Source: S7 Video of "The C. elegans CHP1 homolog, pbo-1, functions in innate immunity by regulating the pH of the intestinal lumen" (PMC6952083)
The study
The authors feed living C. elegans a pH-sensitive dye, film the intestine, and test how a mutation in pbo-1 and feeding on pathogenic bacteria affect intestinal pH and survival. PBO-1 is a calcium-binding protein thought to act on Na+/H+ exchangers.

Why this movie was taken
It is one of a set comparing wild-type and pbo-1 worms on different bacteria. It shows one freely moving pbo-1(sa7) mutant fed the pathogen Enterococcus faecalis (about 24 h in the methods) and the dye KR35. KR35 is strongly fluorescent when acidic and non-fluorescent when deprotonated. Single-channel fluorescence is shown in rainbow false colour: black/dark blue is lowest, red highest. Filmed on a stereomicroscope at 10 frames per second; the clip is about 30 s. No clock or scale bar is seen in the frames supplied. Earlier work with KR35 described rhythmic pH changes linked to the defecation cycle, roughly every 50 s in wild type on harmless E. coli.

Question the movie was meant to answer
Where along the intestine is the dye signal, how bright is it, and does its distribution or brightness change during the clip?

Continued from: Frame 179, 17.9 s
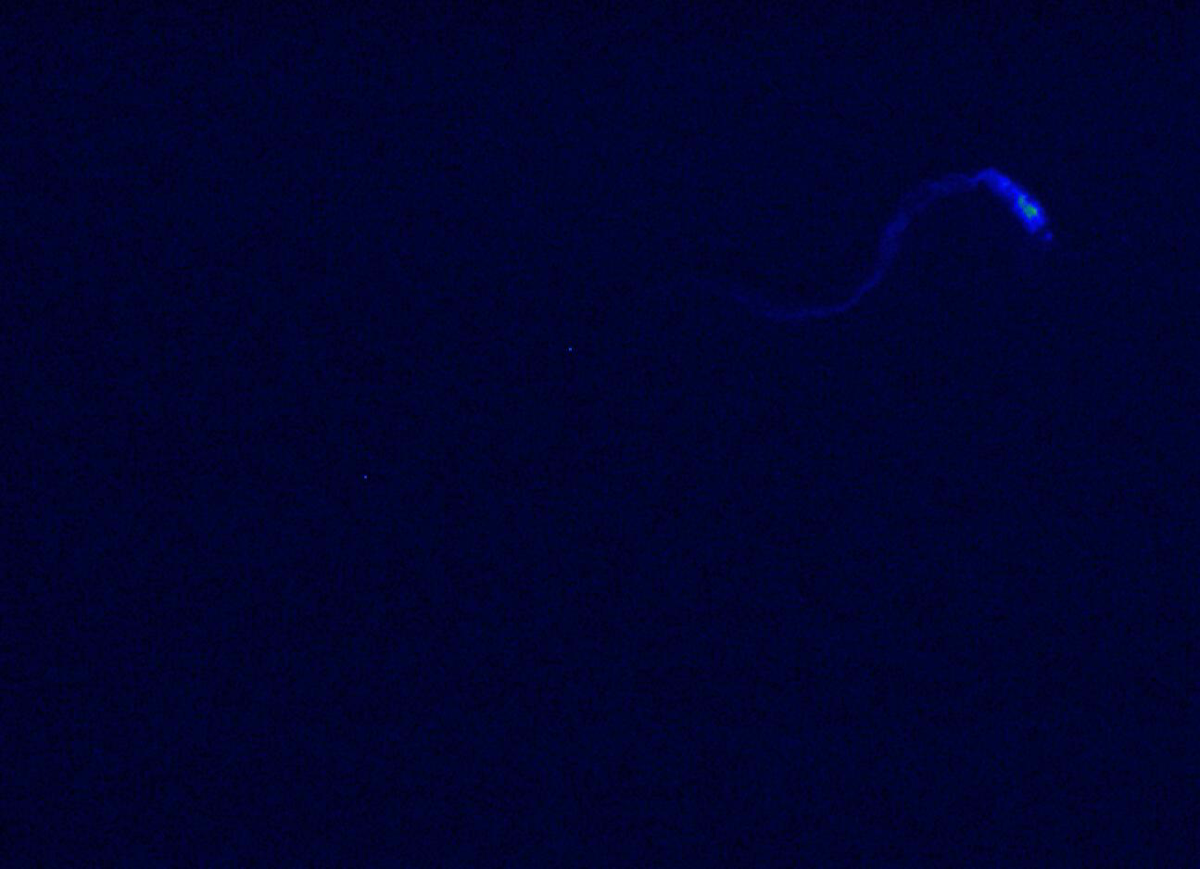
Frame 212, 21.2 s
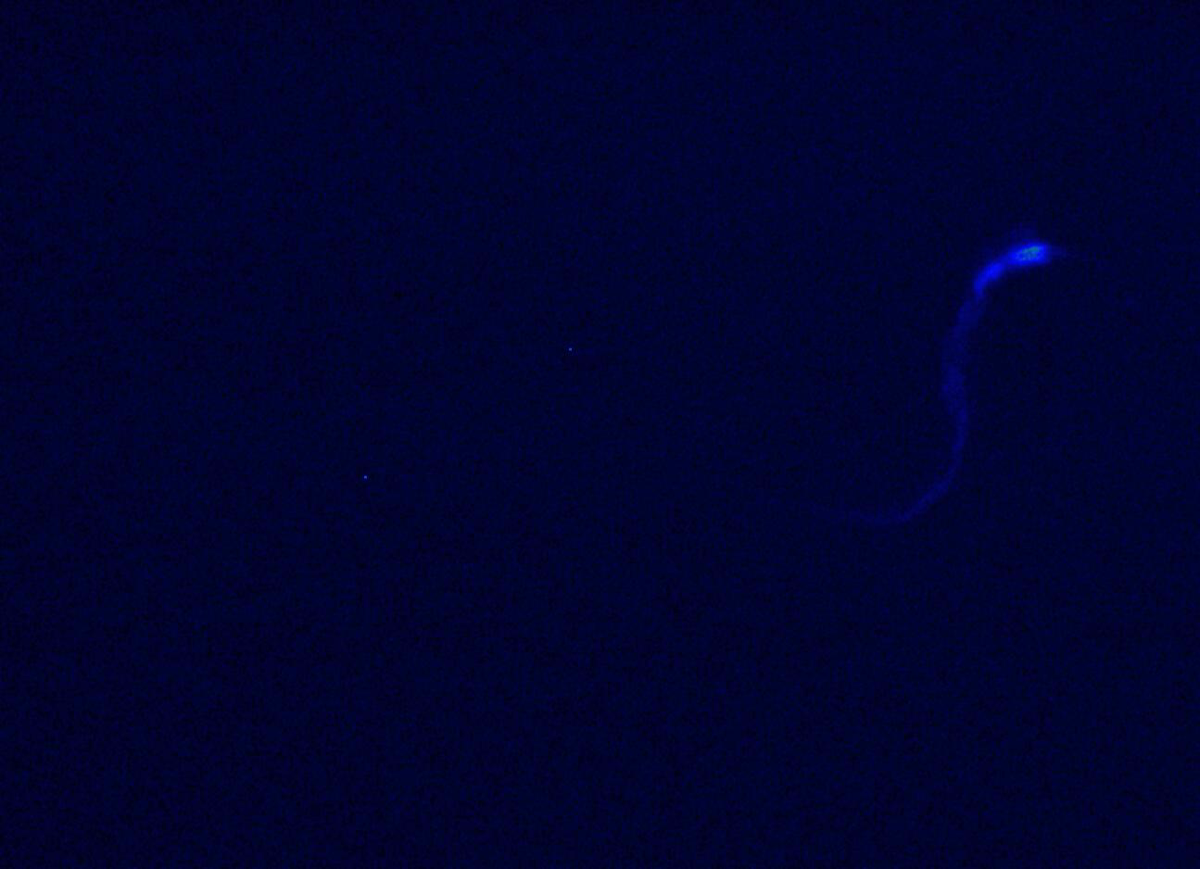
The mutant makes another short reversal and uses it to change course. From 17.9 to 18.9 s its anterior gut backs over the crest and down the near side while the trough behind stays almost fixed and a new bend forms at the tail end, so contraction waves are probably running headward again. It almost pauses until about 19.2 s, then creeps forward, and the faint head trace swings to the opposite side. By 20.1 s the anterior gut has followed onto a new path, leaving the old crest. Backward motor neurons have probably handed control to forward ones while neck muscle set the new heading. By 21.2 s the anterior gut has entered a counter-bend, and a jump of the whole worm at 21.1 s is probably plate movement.

KR35 keeps its front-weighted peak and pinched rear edge through both directions until 20.7 s. Around the pause, from 18.7 to 19.6 s, the sharper image shows that the acid zone is not uniform: a bright front core is followed by a smaller, weaker focus in its rear half. These are probably two local pools of acidic lumen content or dye, usually merged by motion blur. The lower peak at 21.2 s comes with a halo beside the gut, so blur is likely. No acid wave has appeared in about two-fifths of a normal cycle.

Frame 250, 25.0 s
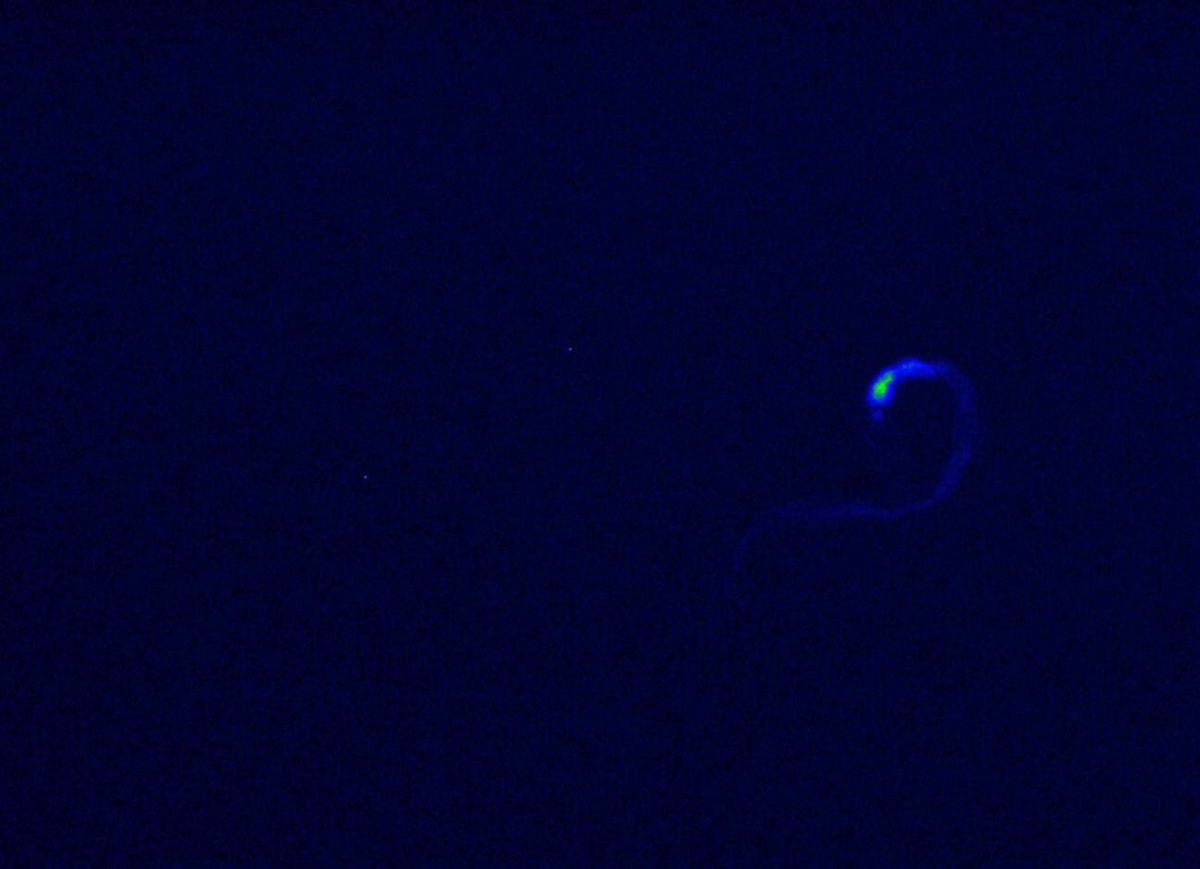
The mutant makes a fourth reversal and this time leaves it through a deep turn. It creeps forward and almost stops by 22.2 s. From 22.3 to 23.7 s its anterior gut backs off the crest and down to the edge of the trough, as a new bend deepens at the tail end, so contraction waves are probably running headward again. Forward crawling then resumes, but the anterior gut bends in the same direction as the trough and forms a hook by 25.0 s, with the faint head trace curling inward. Neck muscle on the inner side is probably contracting strongly. A reversal followed by such a bend suits the start of an omega turn, but the hook at 10.1 s opened again.

KR35 recovers by 21.4 s, so the lower peak at 21.2 s was blur. The peak then climbs over about three frames to its highest level at 25.0 s, exactly as the hook tightens. The signal summed over the zone rises by only about a tenth, so bending may concentrate or reorient the dye under the camera, and further acidification is not established. The acid zone keeps its length, and no acid wave has appeared in about half a normal cycle.

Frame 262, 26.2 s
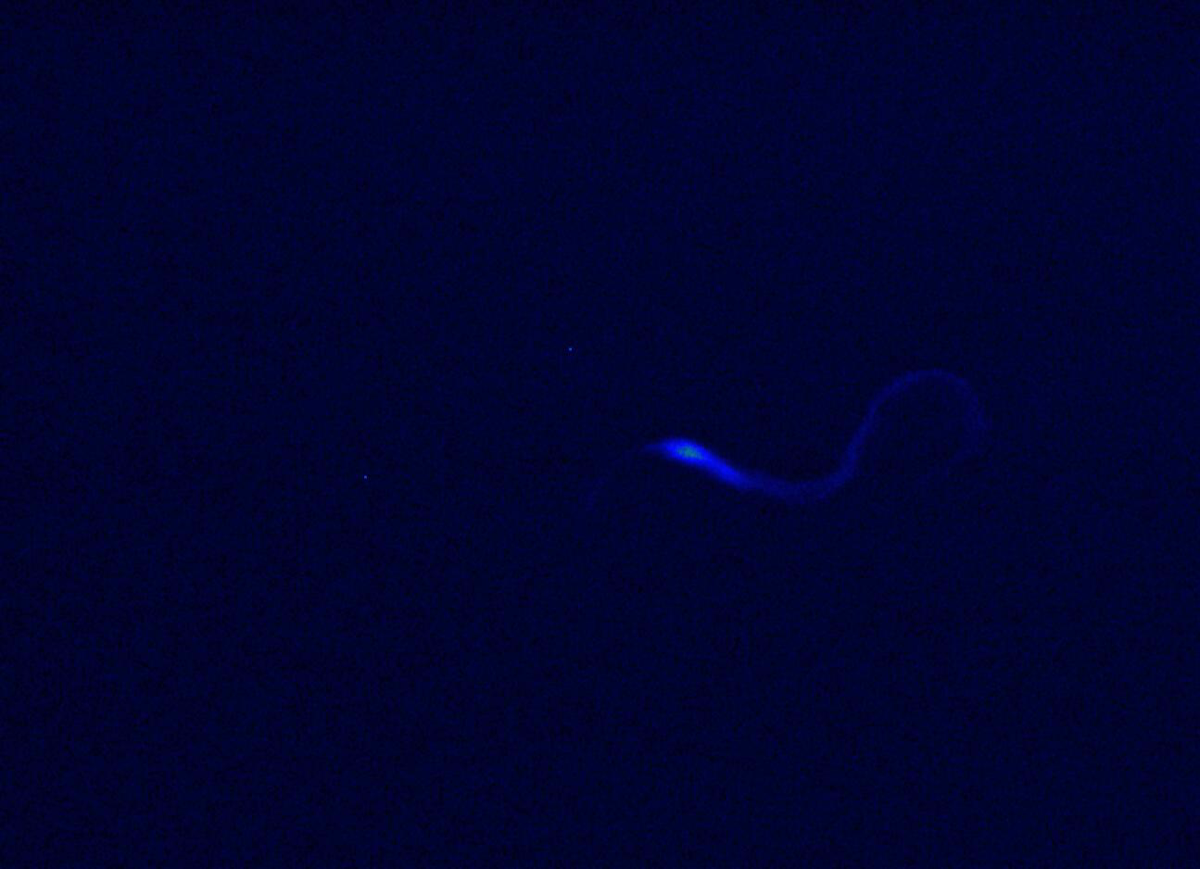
The mutant completes an omega-like turn, so the hook at 25.0 s was not just another steering bend. The anterior gut straightens out of the hook and swings back alongside the dim tail end by 25.4 to 25.6 s, nearly closing a loop. It then leaves roughly opposite to the mid-body's earlier heading, while the body behind slides around the almost fixed loop. The deep bend has therefore passed tailward. Neck muscle has probably switched its contracting side by 25.6 s, when the front curves the other way, and the faint head trace at 26.2 s already points into the next bend.

The acid zone keeps its length and leading peak through this extreme bending, with no visible tailward spread. KR35's brighter peak at 25.0 s is gone by 25.2 s, so it was not sustained acidification. The slight later dimming accompanies fast crawling and softer edges, so blur is likely. No acid wave has appeared in just over half a normal cycle.

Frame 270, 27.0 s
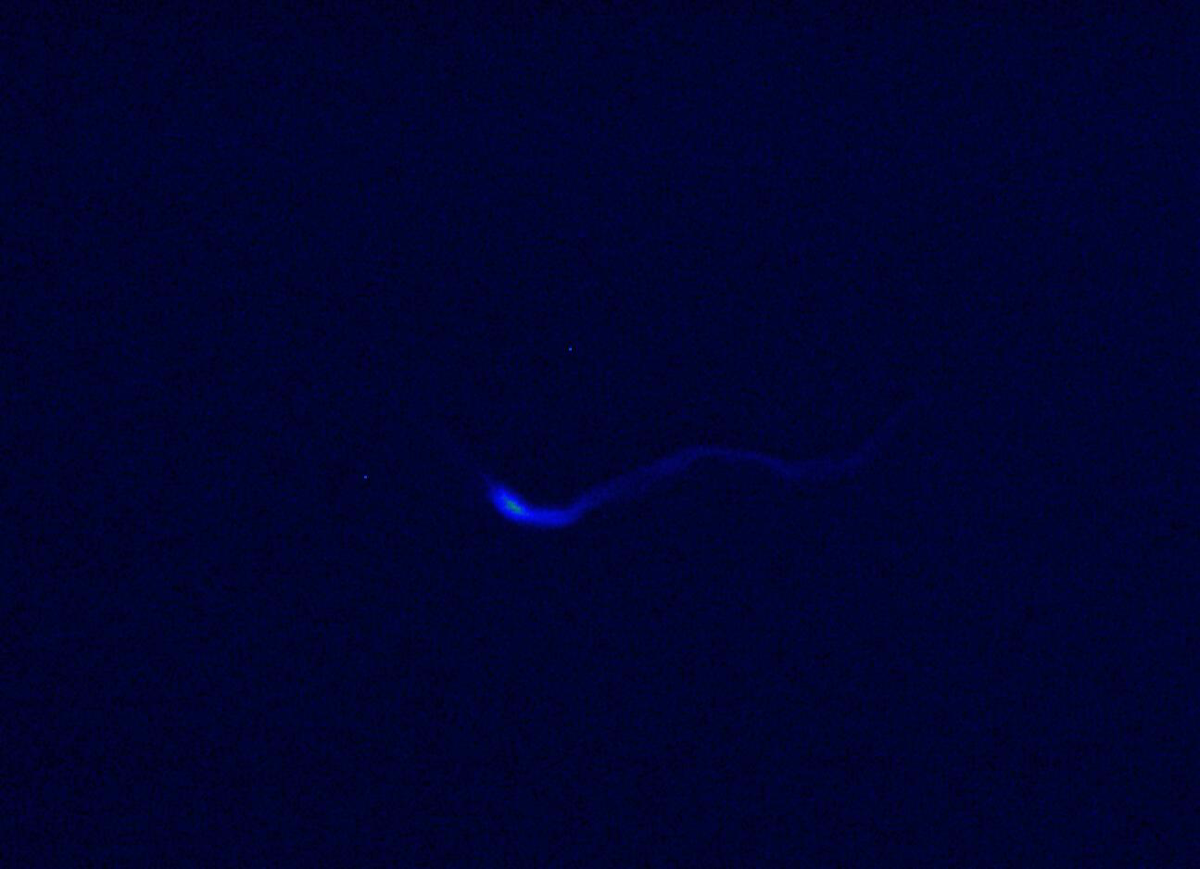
The mutant leaves its omega-like turn in a fast forward run, covering roughly two-fifths of its visible gut length in 0.8 s. Its anterior gut turns into the bend the faint head trace marked at 26.2 s, straightens by 26.7 s, then curves the other way by 27.0 s, with the head trace already leading that counter-bend. Neck muscle has probably switched its contracting side again within about half a second. The last of the loop unwinds at the tail end, and the crest and trough behind stay roughly in place but become shallower. The body is probably slipping slightly sideways or being drawn straighter, so the deep bend was a one-off steering event and not a lasting posture.

The acid zone keeps its length, front-weighted peak and dim gut behind. KR35 stays at its usual mid-scale level, so the slight dimming before 26.2 s was not a loss of acidity. Still no acid wave appears, but part of a normal cycle remains unobserved.

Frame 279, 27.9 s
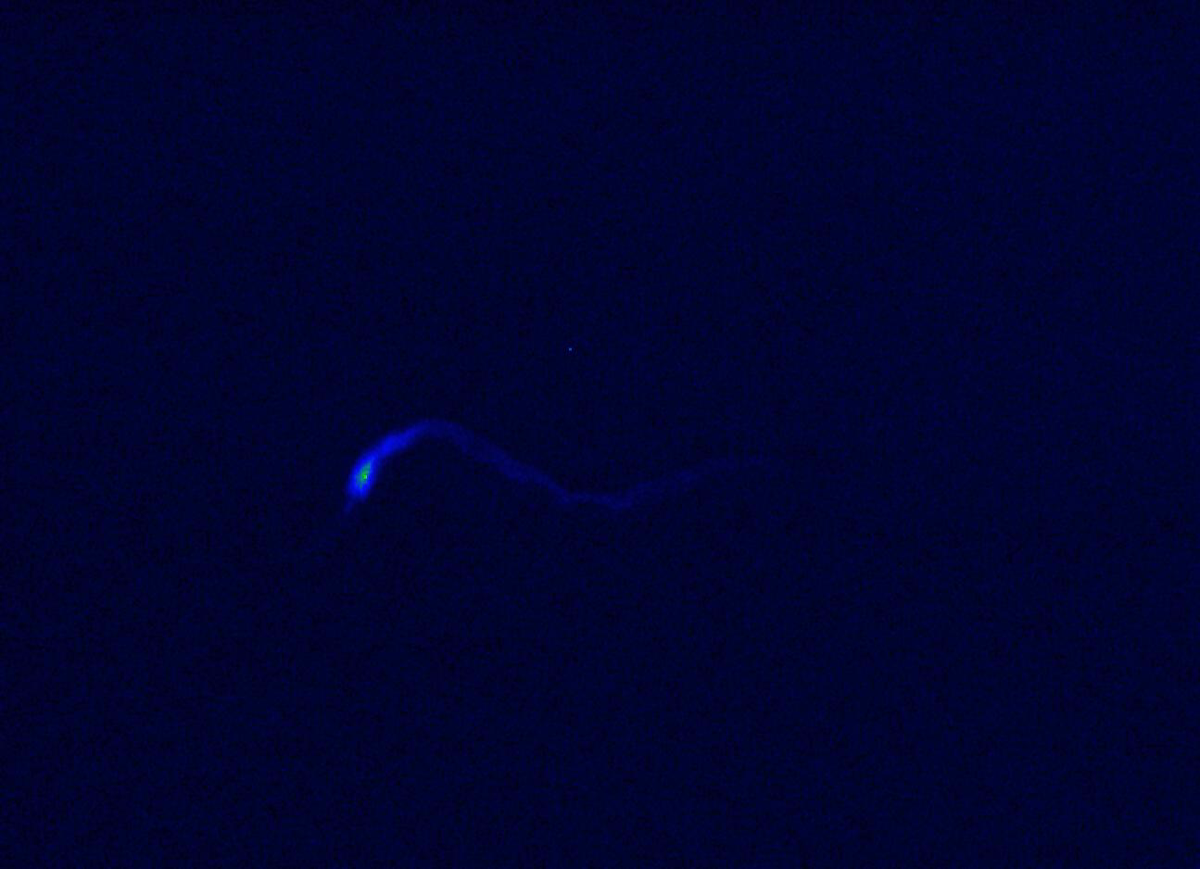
The mutant keeps up its fast forward run, and its bends alternate regularly after the omega-like turn. Its anterior gut climbs out of the trough, straightens by 27.3 s, then arches over and points down the far side by 27.9 s. The faint head trace already curls that way at 27.3 s, so neck muscle has probably switched its contracting side about half a second before the gut completes the bend. The crest and trough behind pass tailward along the body and drift slightly backward, probably because the worm slips a little, though a small plate shift is possible.

The acid zone rides over the new crest with its length, front-weighted peak and dim gut behind unchanged. KR35's peak edges up over the last few frames to 27.9 s, but only to a level seen repeatedly before, and the signal summed over the zone rises by well under a tenth. The fixed bright speck that the zone crosses is too small to explain it; further acidification is not established. No acid wave appears in about 28 s, over half a normal cycle.

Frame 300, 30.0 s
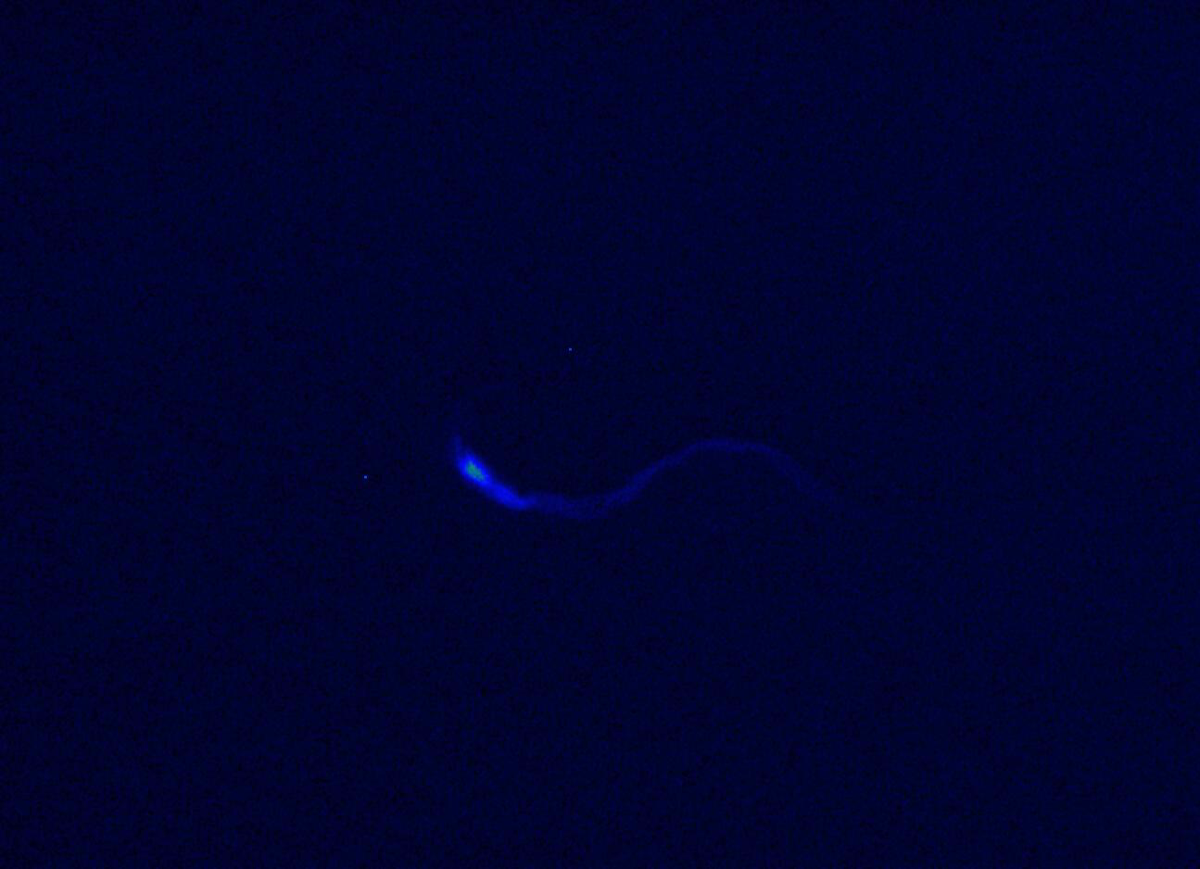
The mutant makes a fifth short reversal. Its anterior gut advances until about 28.1 s, then backs over the crest and down the near side by 29.4 s. The trough behind stays almost fixed while a new bend deepens at the tail end, so contraction waves are probably running headward again. It then nearly pauses, and by 30.0 s the faint head trace curls in the same direction as the trough, probably as neck muscle begins a new turn.

KR35 holds the slightly higher peak of 27.9 s until about 28.5 s, as the worm slows and turns back, even though the fixed speck now lies behind the peak. It then settles to its usual level, so sharper imaging at low speed is the likelier cause. The acid zone ends the clip with its length, pinched rear edge and dim gut behind unchanged. In wild type on harmless bacteria, anterior acidity lasts about 3 to 7 s per cycle (PMC9374441), so 30 s of stability favours a lasting anterior zone. One worm over about three-fifths of a cycle cannot exclude a later wave, nor by itself separate pbo-1 from pathogen effects.

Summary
The *C. elegans* intestine controls luminal pH by moving protons across its epithelial membranes. Na+/H+ exchangers, probably supported by PBO-1, carry some of them. In wild type on harmless bacteria, acidity moves from the posterior to the anterior gut about every 50 s and stays there 3 to 7 s; pbo-1 mutants are reported to have a constantly acidic lumen and no such wave, although their calcium rhythm is largely normal (PMC9374441). This pbo-1(sa7) mutant on *E. faecalis* already has a mid-scale KR35 signal in one short anterior segment at 0.0 s. Its half-maximum length is about a sixth of the visible gut. The signal peaks near the front, often has a weaker second focus in its rear half (clearest at 18.7–19.6 s), drops steeply behind and leaves most of the gut dim. The same zone is present at 5.7, 10.6 and 30.0 s. Lower peaks accompany image smearing and recover. At 2.1 s, for example, the peak halves while the summed anterior signal falls only about a tenth, so these dips do not report proton loss.

The gut moves passively as body-wall muscle drives crawling. The worm reverses at about 11.9–12.8, 14.9–16.8, 17.9–18.9, 22.3–23.7 and 28.2–29.4 s, and makes an omega-like turn at about 25–26 s. None of these movements visibly spreads the acid zone.

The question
The movie answers the descriptive question clearly: KR35 is concentrated in the anterior intestine, at mid-scale, with a faint gut behind, and shows no sustained change in distribution over 30 s. Sharp frames at 0.0, 10.6 and 30.0 s show this best. Recovery from 9.1 to 9.2 s and from 21.2 to 21.4 s argues against real pH dips. A rise of about a tenth in summed signal at 17.8 s coincides with one jump of the whole worm across the field, so it is probably uneven illumination. The brief peak at 25.0 s is gone by 25.2 s.

It answers the biological question only partly on its own, because it covers about three-fifths of a normal cycle and has no control within it. The companion movies help. A wild-type worm on *E. faecalis* brightens anteriorly for only a few seconds, then loses that signal. pbo-1 worms on harmless bacteria and on *P. aeruginosa* hold a bright anterior gut throughout. A lasting anterior zone therefore goes with pbo-1 and not with *E. faecalis* alone. The zone here is dimmer and shorter than in the pbo-1 worm on harmless bacteria, where half-maximum signal covers nearly half the gut. That difference could be a pathogen effect, but these are single worms, display settings differ, and intensity also depends on dye amount. KR35 is also dark above about pH 5.5 (PMC9374441), so the dim gut need not be neutral.

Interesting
1. KR35 drops at a slight pinch, even in fairly straight gut (16.7–16.8 s). The pinch may restrict mixing, or cells on either side may transport protons differently. I am moderately sure of the boundary, but not of its cause. High-resolution imaging with a pH-insensitive luminal dye and cell-junction marker would separate lumen shape, dye amount and acidity.

2. A small KR35 spot recurs ahead of the acid zone (2.6, 9.2, 17.6 s), and a similar spot appears in the pbo-1 worm on *P. aeruginosa*. It probably marks protonated dye in the posterior pharynx, from feeding or leakage through the valve. Confidence is moderate for the location and low for the source. Brightfield overlay and dye pulse-chase could test this.

3. The worm makes five reversals and an omega-like turn in 30 s, suggesting local search, pathogen avoidance or a response to light or plate movement. I am confident of the behaviour but not of the trigger. Undisturbed tracking of wild-type and mutant worms on both bacteria, with illumination controls, would test these causes.

